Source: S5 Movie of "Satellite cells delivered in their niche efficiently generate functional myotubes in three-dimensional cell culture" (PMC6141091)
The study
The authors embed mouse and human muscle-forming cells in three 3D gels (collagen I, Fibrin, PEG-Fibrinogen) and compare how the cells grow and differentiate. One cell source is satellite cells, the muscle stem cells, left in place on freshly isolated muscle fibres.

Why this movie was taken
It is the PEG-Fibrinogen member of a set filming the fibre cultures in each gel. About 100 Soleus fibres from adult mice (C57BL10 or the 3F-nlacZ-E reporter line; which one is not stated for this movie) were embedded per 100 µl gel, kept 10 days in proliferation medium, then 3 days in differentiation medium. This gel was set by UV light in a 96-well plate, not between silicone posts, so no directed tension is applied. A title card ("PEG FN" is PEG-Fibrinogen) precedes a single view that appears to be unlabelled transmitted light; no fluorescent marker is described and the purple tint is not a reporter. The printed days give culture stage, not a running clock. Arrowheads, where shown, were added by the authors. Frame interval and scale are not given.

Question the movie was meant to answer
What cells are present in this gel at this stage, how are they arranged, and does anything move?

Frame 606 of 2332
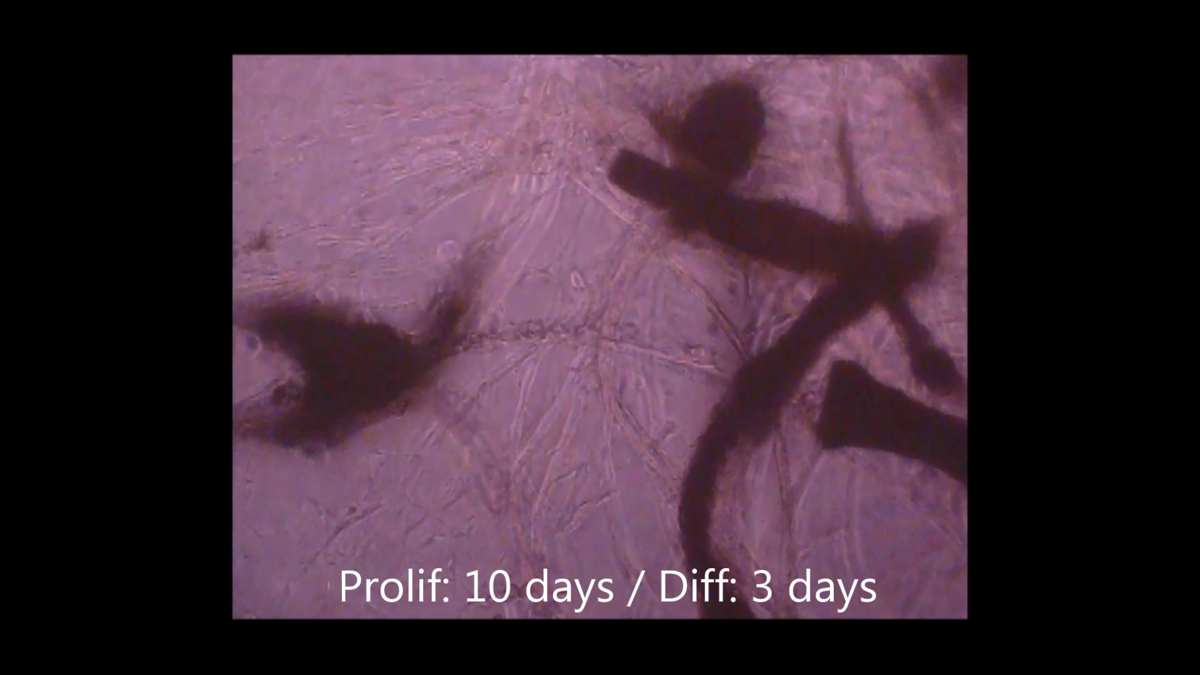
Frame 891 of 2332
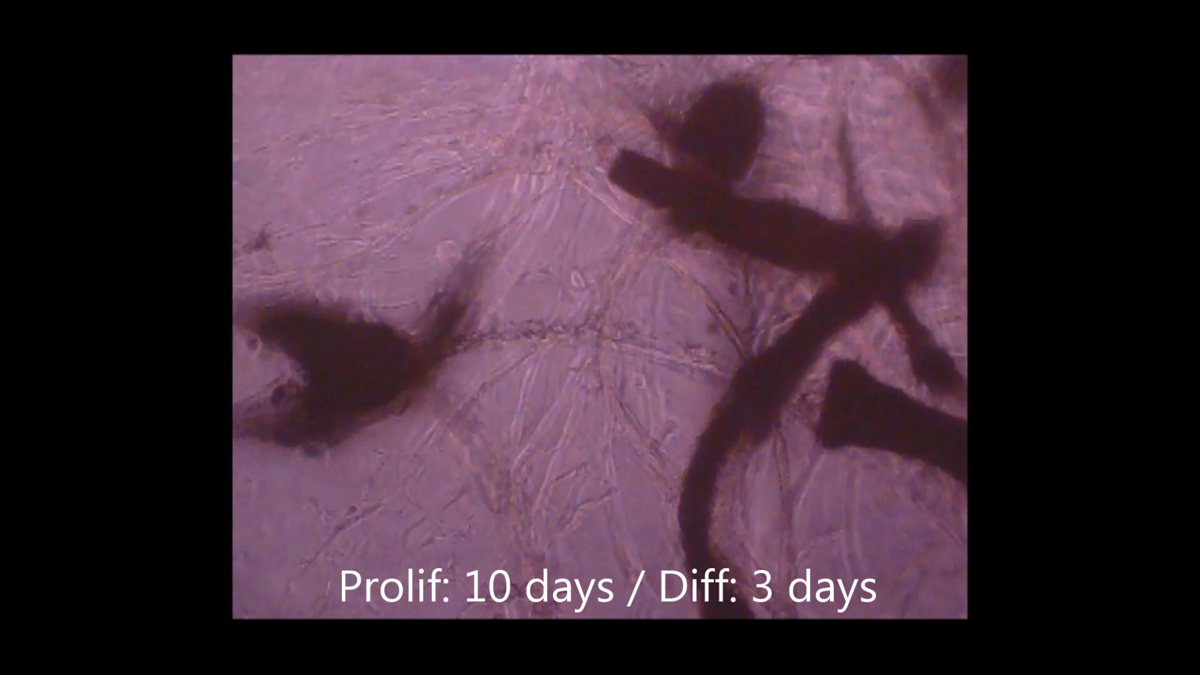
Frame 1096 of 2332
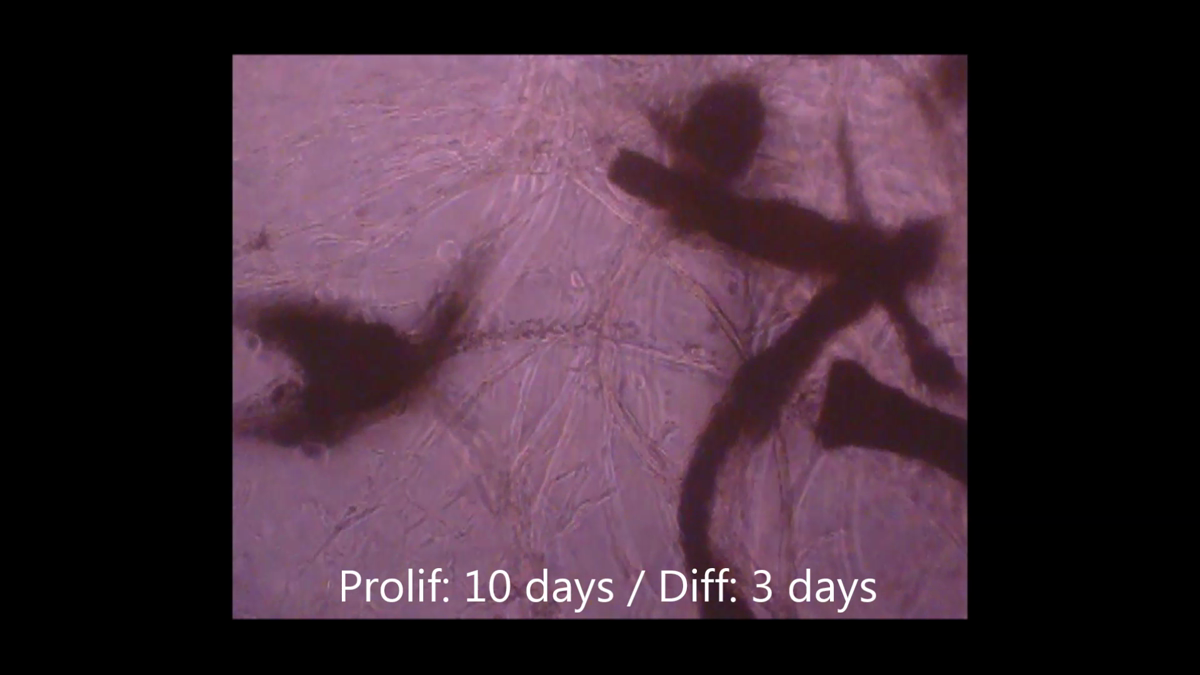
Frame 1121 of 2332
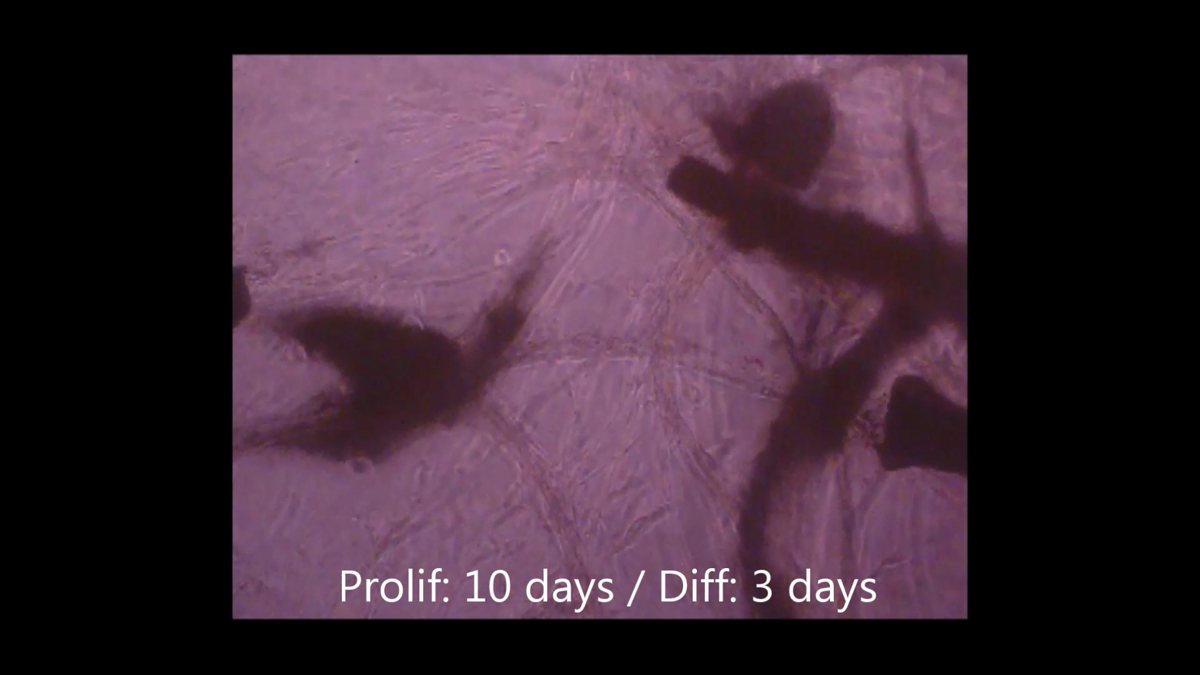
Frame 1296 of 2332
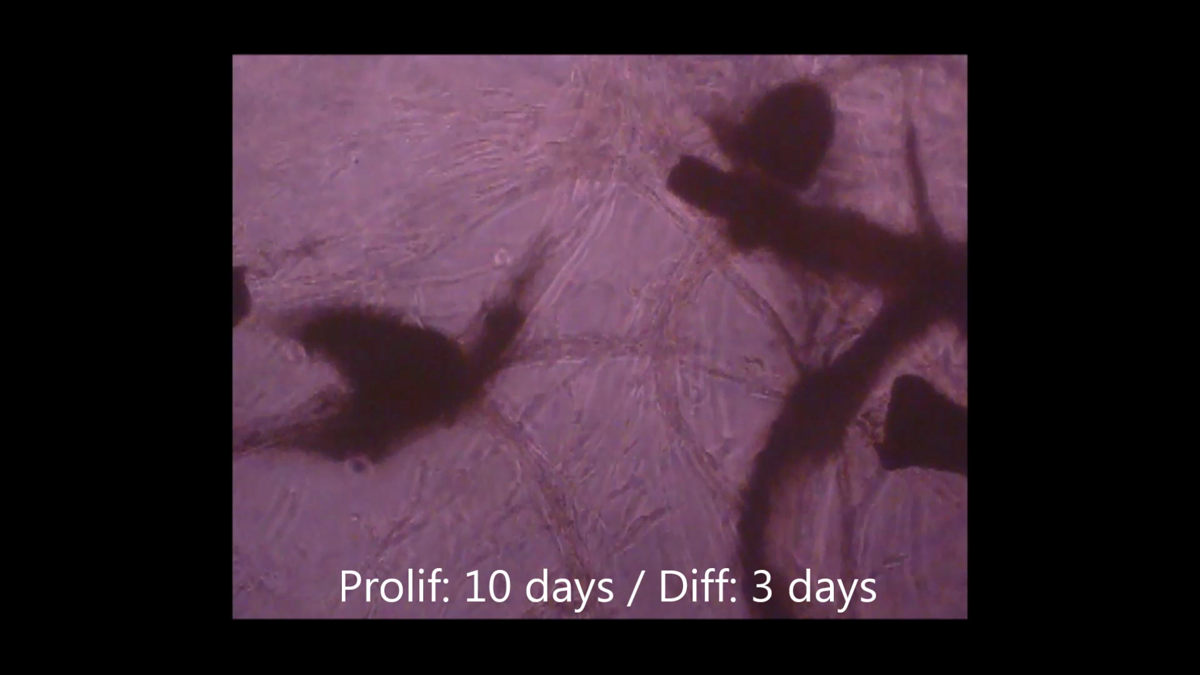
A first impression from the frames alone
One strand alternates between rest, a fused-looking contraction and separate twitches. Seen: the strand lies still until about frame 737 and straightens within one sampled step by 741. It stays partly shortened with small twitches on top, relaxes more between twitches from about 830, and falls quiet near 981. A second bout runs from about 1161 to 1261. In a later take (1976-2331) it contracts without pause. Known: an unfused tetanus arises when calcium release outpaces relaxation. Inference: an abrupt start at the highest drive that slows before stopping suggests spike-frequency adaptation, slow calcium waves gating excitability, or inactivation and recovery. No nerve is described, so the bouting would be intrinsic. The order of takes and the gaps between them are unknown.

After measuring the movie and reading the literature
Muscle strand rests, clenches, then twitches
In one of three takes of one new muscle strand, with no nerve described, it lay still, suddenly shortened and stayed partly shortened while jerking, later relaxed further between jerks, and fell quiet again.

No test of mechanism could be run: the film has no voltage, calcium or drug data, and only every fourth frame was available. What follows is mechanical, from one strand.

Muscle tubes grown without nerves are known to twitch. Does this strand really pass from rest to a held contraction and then to separate twitches? In one of three takes, yes. It is still from 613 to 737 (SD 0.15 px), jumps 2.8 px by 741, and in the next 23 samples never falls below 0.96 px. From about 833 it relaxes further between twitches while peaks keep their height. After 981 it drops and creeps back to rest, with one more twitch at 1009. The second take has rest, a bout and a new onset at 1293, but no clear held phase and no evident fall in the floor. The third, with the field turned round, contracts throughout without a rest. The order is therefore not shown to be fixed.

A partly fused contraction is the likeliest reading of the held phase. The floor is up at the first sample, unlike creep, and its displacement field resembles the twitch field (r 0.71). Simulated very brief twitches failed to hold such a floor, but moderately longer ones summing at the apparent intervals succeeded, so nothing unusual is required. The slow tail may be tonic contraction or gel recoil. The proposed slowing of drive before stopping is not supported: apparent intervals do not lengthen, although they are at the sampling limit. Shortening twitches would serve equally (PMC5358005, abstract).

Whether the bouts arise within the strand is open. A second motion component has four events while the strand is low, yet it is silent before 737 and starts within a sample of the strand, with 10 of 14 events inside the bout. Coupling or a shared trigger remains possible, and so does handling between takes.

In one of four other films, Fibrin S4, a post is held 12-14 px displaced for seven samples (2025-2049), released briefly, held again to about 2117, then moves in separate twitches. Single twitches precede the held phase, and the background control is weak. Collagen S3 shows brief twitches without a plateau in the stretch tracked.

The paper reports spontaneous contraction in all three gels, but the passages read and Fig 5 hold no time course. The nearest paper opened, PMC5095645, records electrical bursts in nerve-free myotubes, so bouts are expected. What is added is one strand's mechanical course through a bout.

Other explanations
1. Viscoelastic recoil makes the raised floor. For: slow tail, 64 ± 13 frames, field only weakly like the twitch field (r 0.34). Against: floor full from the first sample. About 20% as sole cause.
2. Fast, fully relaxing twitches under-sampled. For: intervals at the sampling limit. Against: 23 of 23 samples at or above 0.96 px; brief simulated twitches fail at 5-12 frame intervals; intervals below 5 frames were not simulated. Below 5%.
3. Spike-rate slowing before stopping (first reader). Came out unsupported: apparent intervals average 11.5 frames early and 9.3 later, i.e. not longer, but aliased. About 20%.
4. Shorter twitches ('sag' of unfused tetani, PMC5358005, abstract only). Fits a falling floor with unchanged peaks in take 2; take 3 shows no evident fall. Untested. About 20%.
5. Tonic or slow-calcium contraction beneath twitches. Fits 1153-1157 and 1269-1277 (5 samples) and the tail. Untested. About 30%. Mechanisms 3-5 can combine.
6. Shared trigger or pull from the second source. For: event at 737, one sample before onset (n = 1), and 10 of 14 events within the bout. Against: 4 later events did not start a bout. About 25%.
7. Stage or focus motion as the whole signal: below 3%. Handling as a trigger: cannot be excluded, as the field was shifted and later turned between takes.

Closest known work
Nearest: PMC5095645 (opened, passages). Spontaneously contracting rat primary myotubes without nerve fire concomitant bursts of field potentials from day 3-4. Same: aneural, bursts. Different: 2D, electrical, bursts shared across the array. Left as new: the mechanical course of one bout in one strand in a 3D gel.
PMC6190753 (opened, passages): mouse myotubes contract without innervation through spontaneous calcium changes and nAChR opening (citing older work); spike maps.
PMC4337710 (opened, passages): human myobundles twitch spontaneously; tetanus evoked electrically.
PMC5760720 (opened, passages): spontaneous calcium transients and contraction; evoked tetanus.
PMC5358005 (abstract only): sag in unfused tetani.
No match for the mechanical sequence was seen, but the search was small and older electrophysiology is poorly covered.

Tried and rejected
Whole-frame differences: compression noise hides the strand. Take 1 grid components: contaminated by moving arrowheads; its ROI traces drift, so not used. Take 4 ROI: twitches throughout, no clear rest. Frames between 737 and 741 are not available. S4 background control is weak: right background recovered 5.9 of 10 injected px and did not follow the post (r -0.03); left background did (r 0.79) with small motion (SD 1.3 px). S1/S2: camera changes dominate. Independence of the second source: withdrawn to 'partly separate' because it starts with the strand.

